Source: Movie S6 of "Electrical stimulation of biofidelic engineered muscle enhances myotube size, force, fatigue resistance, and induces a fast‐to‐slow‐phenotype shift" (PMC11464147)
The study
The authors grow 3D human skeletal muscle tissues from primary human skeletal muscle cells and dermal fibroblasts (20:1) in a fibrin/Matrigel hydrogel. Each tissue is suspended between two elastic polymer (POMaC) wires in the Biowire II platform. They study how culture time, chronic electrical stimulation and a drug affect the tissues.

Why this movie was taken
It illustrates how contractility is measured, by optically tracking a wire. The wire is seen under UV light (about 350 nm excitation, 470 nm emission; shown blue) at 10× magnification; the muscle itself is not labelled. The tissue receives electrical field stimulation at 100 Hz; the methods give 4 ms pulses for 6 s at 37°C. Single panel. Tissue age, whether it had been chronically stimulated, frame interval and scale are not given.

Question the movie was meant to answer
Does the wire's position or shape change when the tissue is stimulated at 100 Hz, and if so, how over time?

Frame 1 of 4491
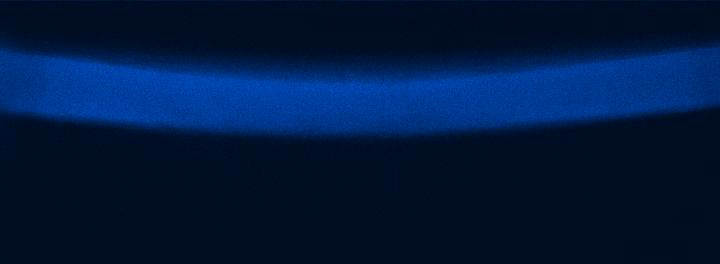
The system is an engineered strip of human skeletal muscle pulling on an elastic anchor. Myotubes formed from the primary muscle cells, with a few fibroblasts among them, sit in a fibrin/Matrigel gel strung between two POMaC wires. Only one wire is visible here, by its fluorescence; the muscle is unlabelled, so its behaviour must be read from how far it bends the wire.

In skeletal muscle generally, each field pulse depolarizes the membrane, voltage sensors in the T-tubules open ryanodine receptors, and calcium released from the sarcoplasmic reticulum lets myosin pull on actin. SERCA pumps then clear the calcium. At 100 Hz, pulses arrive every 10 ms, too fast for clearance and relaxation between them, so twitches should fuse into a tetanus. The experiment tests whether this tissue can build such a force and hold it for 6 s.

The wire is already bowed in a smooth, shallow arc, so the tissue is probably under resting tension and lies on the convex side. That tension would come from cells compacting and remodelling the gel, although a wire mounted slack could look similar. One frame cannot separate passive from active force; I take this as the provisional baseline, presumably before stimulation.

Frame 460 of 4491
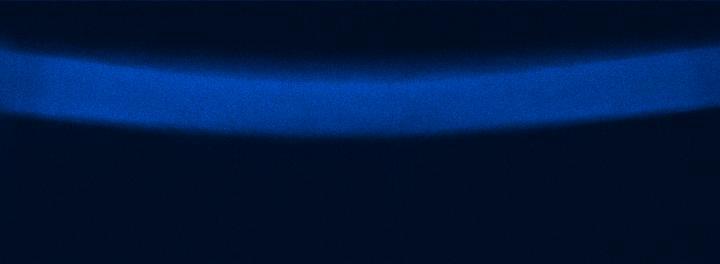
The muscle holds a constant pull on its anchor: the wire keeps the same arc and position through frame 460, with no shift beyond image noise. A steady load fits passive tension, carried by the compacted gel, the myotubes' cytoskeleton and probably some slow fibroblast traction, none of which needs calcium cycling. It argues against rhythmic contraction, and a spontaneous twitch is unlikely to have slipped between samples: twitches in the companion 1 Hz movie each bend the wire for about 100 frames, if the two movies run at comparable rates.

A fused tetanus already under way could also look flat, because cross-bridges would cycle without relaxing between pulses. But neither a rise in force nor a sag has appeared, so resting tissue before the pulses begin remains the simpler reading. The stable wire gives a clean reference: a later deepening of the arc toward the tissue would report active force added to this resting load.

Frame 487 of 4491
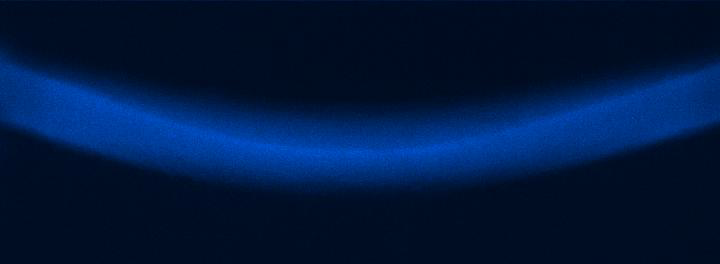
The muscle has switched from passive holding to active contraction. Between frames 460 and 487 it draws the middle of the wire toward the tissue by about four-fifths of a wire width, while the parts nearer the anchored ends move much less, as expected for load applied mid-span. This onset supports reading the earlier plateau as rest and makes a tetanus already under way unlikely.

The pull builds in every sampled step without slipping back, fastest around frames 473 to 481 and somewhat slower by 487. Known excitation-contraction coupling would explain this: repeated pulses keep calcium high, more cross-bridges attach, and sarcomeres shorten, taking up slack in the compliant gel while bending the wire. The modest slowing probably reflects the force-velocity behaviour of muscle: as the wire bends and resists more, the same myosins shorten against a heavier load. The absence of relaxation fits fusion, though sparse sampling could miss small ripple.

The wire's blurred concave side suggests twisting or out-of-plane movement, so planar displacement may not capture the whole force.

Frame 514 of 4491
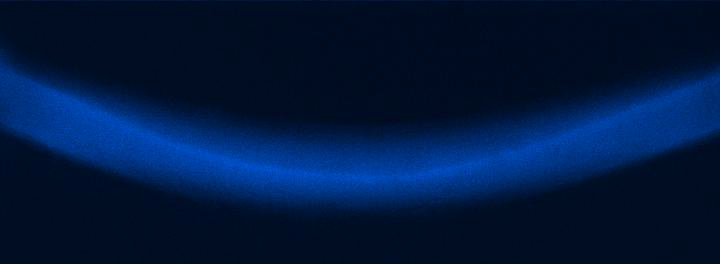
The muscle is still adding force, or at least shortening further, well after the first fast pull. Mid-span, the wire moves toward the tissue by roughly another two-fifths of its width, and its ends again move much less. It advances in every sampled step with no backward slip, so the contraction remains fused at this sampling. Its speed falls to under half of that at the start of the interval, but the rise has not reached a plateau.

A fast then slow rise could mean that most responsive myotubes activate at once, then calcium accumulates over successive pulses because SERCA cannot clear it, bringing more cross-bridges into play. Cultured myotubes often have immature T-tubules and slow or developmental myosins, which would prolong the rise. Alternatively, the gel and polymer wire may creep under a nearly constant force. Deflection alone cannot separate these; recovery after stimulation would help, since creep should leave a slowly fading offset.

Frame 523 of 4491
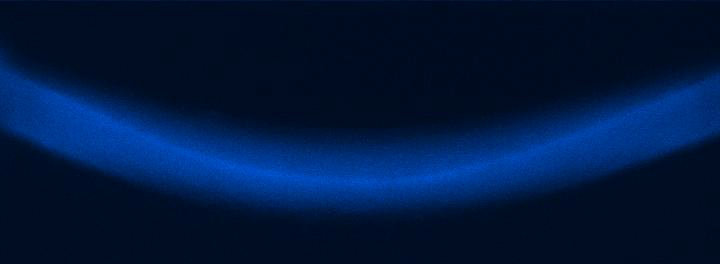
The muscle is still shortening against its anchor. In this short interval the wire moves mid-span by less than a tenth of its width, while its ends barely move, and there is no backward slip. The advance per frame is about half the average of the preceding interval, so the climb is slowing smoothly; it has not stopped, and nothing yet shows how far from balance with the wire's elastic recoil the tissue is.

Known muscle physiology offers a likely explanation: as calcium release and SERCA uptake come closer to matching, each further pulse recruits fewer extra cross-bridges, and the myosins already attached shorten more slowly against the stiffer pull of the bent wire. They still cycle and spend ATP. Creep of the gel or wire could give the same drift, and this interval does not separate the two. The lack of sag argues against marked fatigue or loss of excitability so far, although creep could mask a small fall in force.

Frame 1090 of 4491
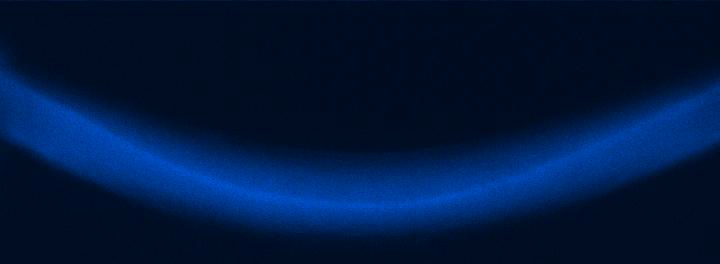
The muscle now holds a near-plateau tetanus, with no sag by frame 1090. Mid-span, it has drawn the wire toward itself by about another third of a wire width since frame 523. More than half of that came by frame 617, and the steps then shrink until the last few barely exceed noise. A substantial slow phase therefore followed the fast pull.

This decelerating rise fits calcium settling toward a level where release matches SERCA uptake while the last available cross-bridges join and the shortening myotubes stretch gel and wire. Viscoelastic creep at constant force would look similar. The sustained pull argues against marked failure of excitation, calcium release or ATP supply, though creep could hide slight fatigue.

No relaxation has appeared, so stimulation is probably continuing. If the train lasts 6 s as stated, over 600 frames since onset imply roughly 100 frames per second or more.

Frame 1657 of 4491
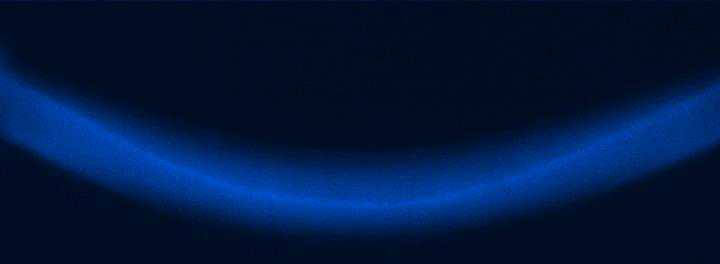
The muscle is holding a fused tetanus that has just passed its peak. The wire bends most between about frames 1100 and 1300, then eases back very slightly; by frame 1657 mid-span has given up about 1% of the active bend, and the parts nearer the ends ease with it. The slow rise has therefore ended, and a faint sag has begun. Myosin heads are presumably still cycling and spending ATP with almost no net shortening, while calcium release nearly balances SERCA uptake.

A loss this small could be the first sign of fatigue: slightly less calcium released per pulse, phosphate building up around the cross-bridges, or a few myotubes losing excitability. Alternatively, the gel or its grip on the wire may yield, letting the wire straighten a little without weaker myosin; creep of the wire itself would do the opposite and deepen the bend. Substantial fatigue or failure of excitation looks unlikely so far.

Nothing marks the end of the pulses, and sustained tension suggests they continue, although delayed relaxation could outlast them. Nearly 1,200 frames have passed since onset, so if the 6 s train is still running, my earlier minimum frame rate rises to roughly 200 per second.

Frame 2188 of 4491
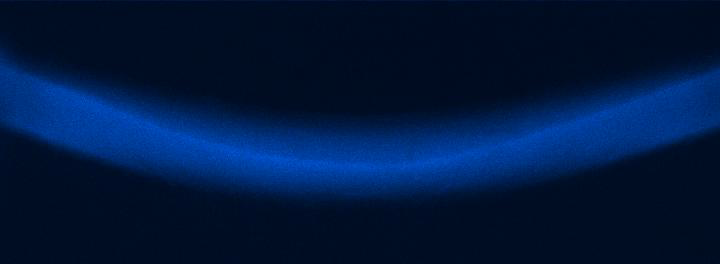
The muscle has begun to relax. Its tetanus sags slowly, to about 96% of the peak bend by frame 2050; from about frame 2070 the fall gathers speed, and by 2188 the middle of the wire has sprung back by about six-tenths of a wire width, while the ends recoil less. About six-tenths of the active bend remains, so force is falling but far from gone.

The break from a slow sag to a rapid fall probably means the pulses have stopped, although sudden excitation failure is possible. Without new calcium release, SERCA would clear the cytosol, troponin would let go of its calcium, and cross-bridges would detach without being replaced, letting the wire's stored elastic energy stretch the myotubes back. The fall starts gently and then accelerates, as in mouse fast muscle, where a slow phase ends when some sarcomeres yield (PMC11929500).

If this ends a 6 s train, about 1,610 frames since onset suggest roughly 270 per second. The companion 1 Hz movie, apparently of the same wire, twitches every 166 frames; a shared rate would make this contraction nearly 10 s.

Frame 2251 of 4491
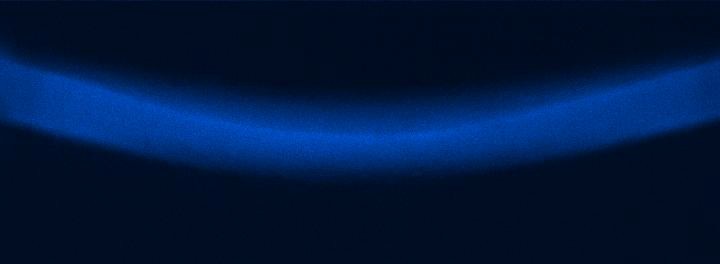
The muscle keeps relaxing, but more slowly: mid-span, the wire springs back by a little over another third of its width, covering more distance early in the interval than late, while its ends recoil less. Just under two-fifths of the active bend remains. The wire never moves back toward the tissue, so no renewed contraction is visible, which strengthens the reading that the pulses have stopped.

A decelerating release is what falling calcium would produce. SERCA pumps clear the cytosol, troponin loses calcium, and attached myosins let go faster than new ones bind. As force drops, the wire also has less stored energy to restretch the myotubes, and the viscous gel would slow recoil.

The bend fell to half of its peak about 145 frames after release began, whereas contraction took only about 30 frames to reach half. That is roughly 0.5 s, or 0.9 s at the companion movie's rate. It would be slow compared with adult fast muscle, probably reflecting limited SERCA, slow or developmental myosins, or gel drag; deflection alone cannot rank them. In other primary human muscle bundles, twitches ran about twofold slower than in adult muscle (PMC4337710).

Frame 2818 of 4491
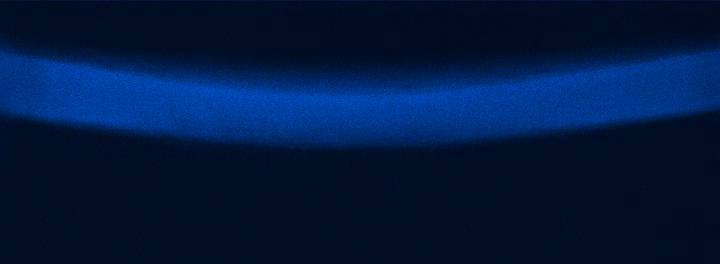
The muscle has largely relaxed. Mid-span, the wire springs back by about half its width, more than half of that by frame 2345; the recoil then slows to a gentle drift after about frame 2535. No pull back toward the tissue appears, further supporting the end of stimulation.

Compared with rest, roughly a tenth of the active bend remains. Two things could hold it: a few myotubes with slightly raised calcium and slowly detaching cross-bridges, or gel and wire that crept during the long tetanus and recover viscoelastically. This interval lasts about 2 s if the pulses ran 6 s, or over 3 s at the companion movie's rate. Either is long for SERCA to clear calcium, so creep or slack in the stretched gel probably contributes.

The blurred concave side narrows as the load falls, so the twist or tilt seen at onset was probably produced by muscle force and is mostly reversible.

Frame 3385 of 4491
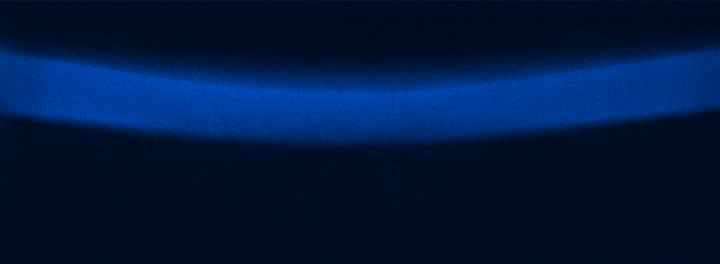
The muscle is essentially back at rest, and what remains is a slow tail of recovery. Over the whole interval the middle of the wire recoils by only about a twentieth of its width, steadily and in very small steps, while its ends hardly move. No pull toward the tissue appears, so at this sampling there is no sign of renewed stimulation or spontaneous contraction.

The bend still exceeds its resting level by about 6 to 7% of the active bend, down from about 9% at the start of the interval. The interval adds about 2 to 3.5 s, depending on the true frame rate, by which time SERCA would normally have cleared most released calcium. Such a slow drift therefore fits viscoelastic recovery better than ongoing cross-bridge release: fibrin gel, myotube cytoskeleton and wire are probably creeping back toward their earlier lengths. A small group of myotubes with poorly cleared calcium, or slowly detaching myosins, could still hold some tension. Continued fading would support reversible creep; a stable offset would suggest lasting slippage or a new resting tension.

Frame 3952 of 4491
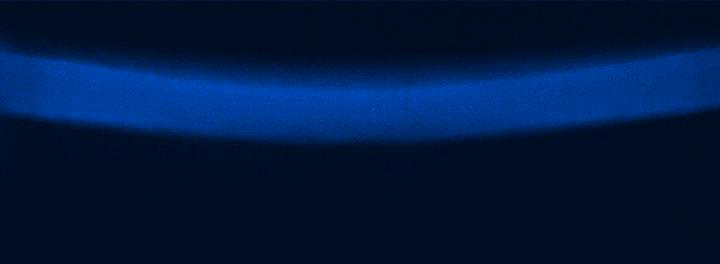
The muscle stays at rest, and the recovery tail is slowing without having stopped. From frame 3385 to 3952, the middle of the wire recoils by a few hundredths of its width, about half as far as in the previous interval, and its ends move even less. No twitch or renewed pull appears at this sampling, so there is no sign of further pulses or spontaneous contraction.

About 5% of the active bend still remains. Nearly 1,900 frames have passed since relaxation began, longer than the contraction itself took. Ordinary calcium clearance and cross-bridge detachment should be finished by then, so the residue is more likely mechanical: gel and wire recovering very slowly, or small slippage in the gel or at its attachment to the wire. Persistently raised calcium in some myotubes remains possible. The continued, decelerating fade supports viscoelastic recovery, though it may be settling toward a small lasting offset.

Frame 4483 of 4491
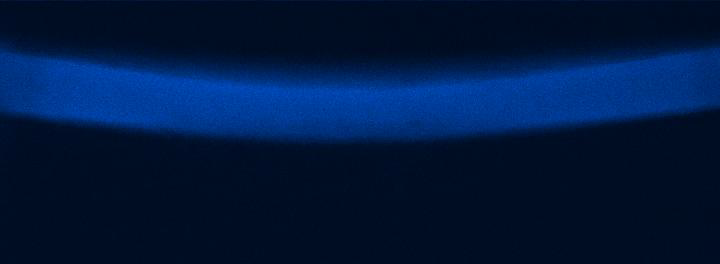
The muscle stays relaxed to the end of the movie. From frame 3952 to 4483 mid-span recoils by only about a hundredth of the wire's width, and the ends scarcely move. No twitch or renewed pull appears at this sampling, so nothing suggests further pulses or spontaneous contraction.

About 2,400 frames have passed since relaxation began, half as long again as the contraction. Recovery has become very slow, and a little under 5% of the active bend remains. Over the last part of the movie the fade levels off near 4%, which could be slight slippage or rearrangement of gel and attachments, or a new resting tension; recovery over minutes would look nearly flat here, so a lasting offset is not established.

Overall, the tissue built force quickly, then slowly, held it with only a slight sag, and relaxed with a gentle start, a fast fall and a long tail, as expected for a fused tetanus. Bending alone cannot separate the calcium, cross-bridge and gel contributions.

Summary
Human myotubes in a gel pull on an elastic polymer wire, so the wire's bend reports their force. In skeletal muscle generally, field pulses depolarize the membrane, the sarcoplasmic reticulum releases calcium, and myosin pulls on actin; at 100 Hz, calcium cannot clear between pulses, so twitches fuse. Here the tissue held a steady resting load to about frame 460, then contracted. It pulled fastest around frames 473 to 481, reached about three-quarters of its peak active bend by frame 514, and rose slowly to a peak between about frames 1100 and 1300. It then sagged by 3 to 4% to frame 2050. From about frame 2070 it relaxed, gently and then fast, probably because pulses stopped; half the active bend was gone by about frame 2216. Release took about 145 frames to halfway, five times longer than the rise. About a tenth of the bend was left at frame 2818 and a little under 5% at 4483. A 6 s contraction would mean roughly 270 frames per second. The companion 1 Hz movie, apparently of the same wire, twitches every 166 frames, so a shared rate would make it nearly 10 s; absolute times stay uncertain.

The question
Yes, the wire changes both position and shape. At the peak the muscle has drawn its middle about 1.7 wire widths toward the tissue while the ends move less than half as far, deepening a shallow arc into a strong bow (frame 1 against 514 and 1090). This is about eight times the twitch deflection in the companion movie. Displacement rises fast then slowly, stays nearly flat with a slight sag, and falls nearly to its starting position (2818, 4483). The movie answers this clearly for the deflection. It answers only partly for the cause and timing: no stimulus marker or clock is visible, and sampled frames show no ripple but could miss one that falls in step with the sampling. Without wire calibration, force stays relative.

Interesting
First, the fast then slow rise could reflect quick activation followed by calcium accumulation, or gel and wire creep. The later sag could be mild fatigue, or the gel or its grip on the wire yielding; the companion brightfield 100 Hz movie sags too, by roughly a tenth. I am confident of the shapes, not the causes. Simultaneous calcium imaging, and loading a cell-free gel and wire with a matching force step, would separate them.

Second, a small bend outlasts contraction, yet roughly halves between frames 2818 and 4483. This favours slow viscoelastic recovery, though lingering calcium or cross-bridges could contribute and the tail may be settling at a small lasting offset. Confidence is moderate. Longer recording, with a myosin inhibitor such as para-nitroblebbistatin (more photostable than blebbistatin, PMC4886532) added after stimulation, would test it.

Third, during tetanus the wire shows an internal ridge and a blurred concave side, and both largely vanish on relaxation. The muscle may twist or tilt its anchor, perhaps because myotubes attach unevenly around it, so planar tracking would miss some force. Defocus is an alternative; confidence is moderate. Side-view imaging and staining of myotubes around the wire would test it.

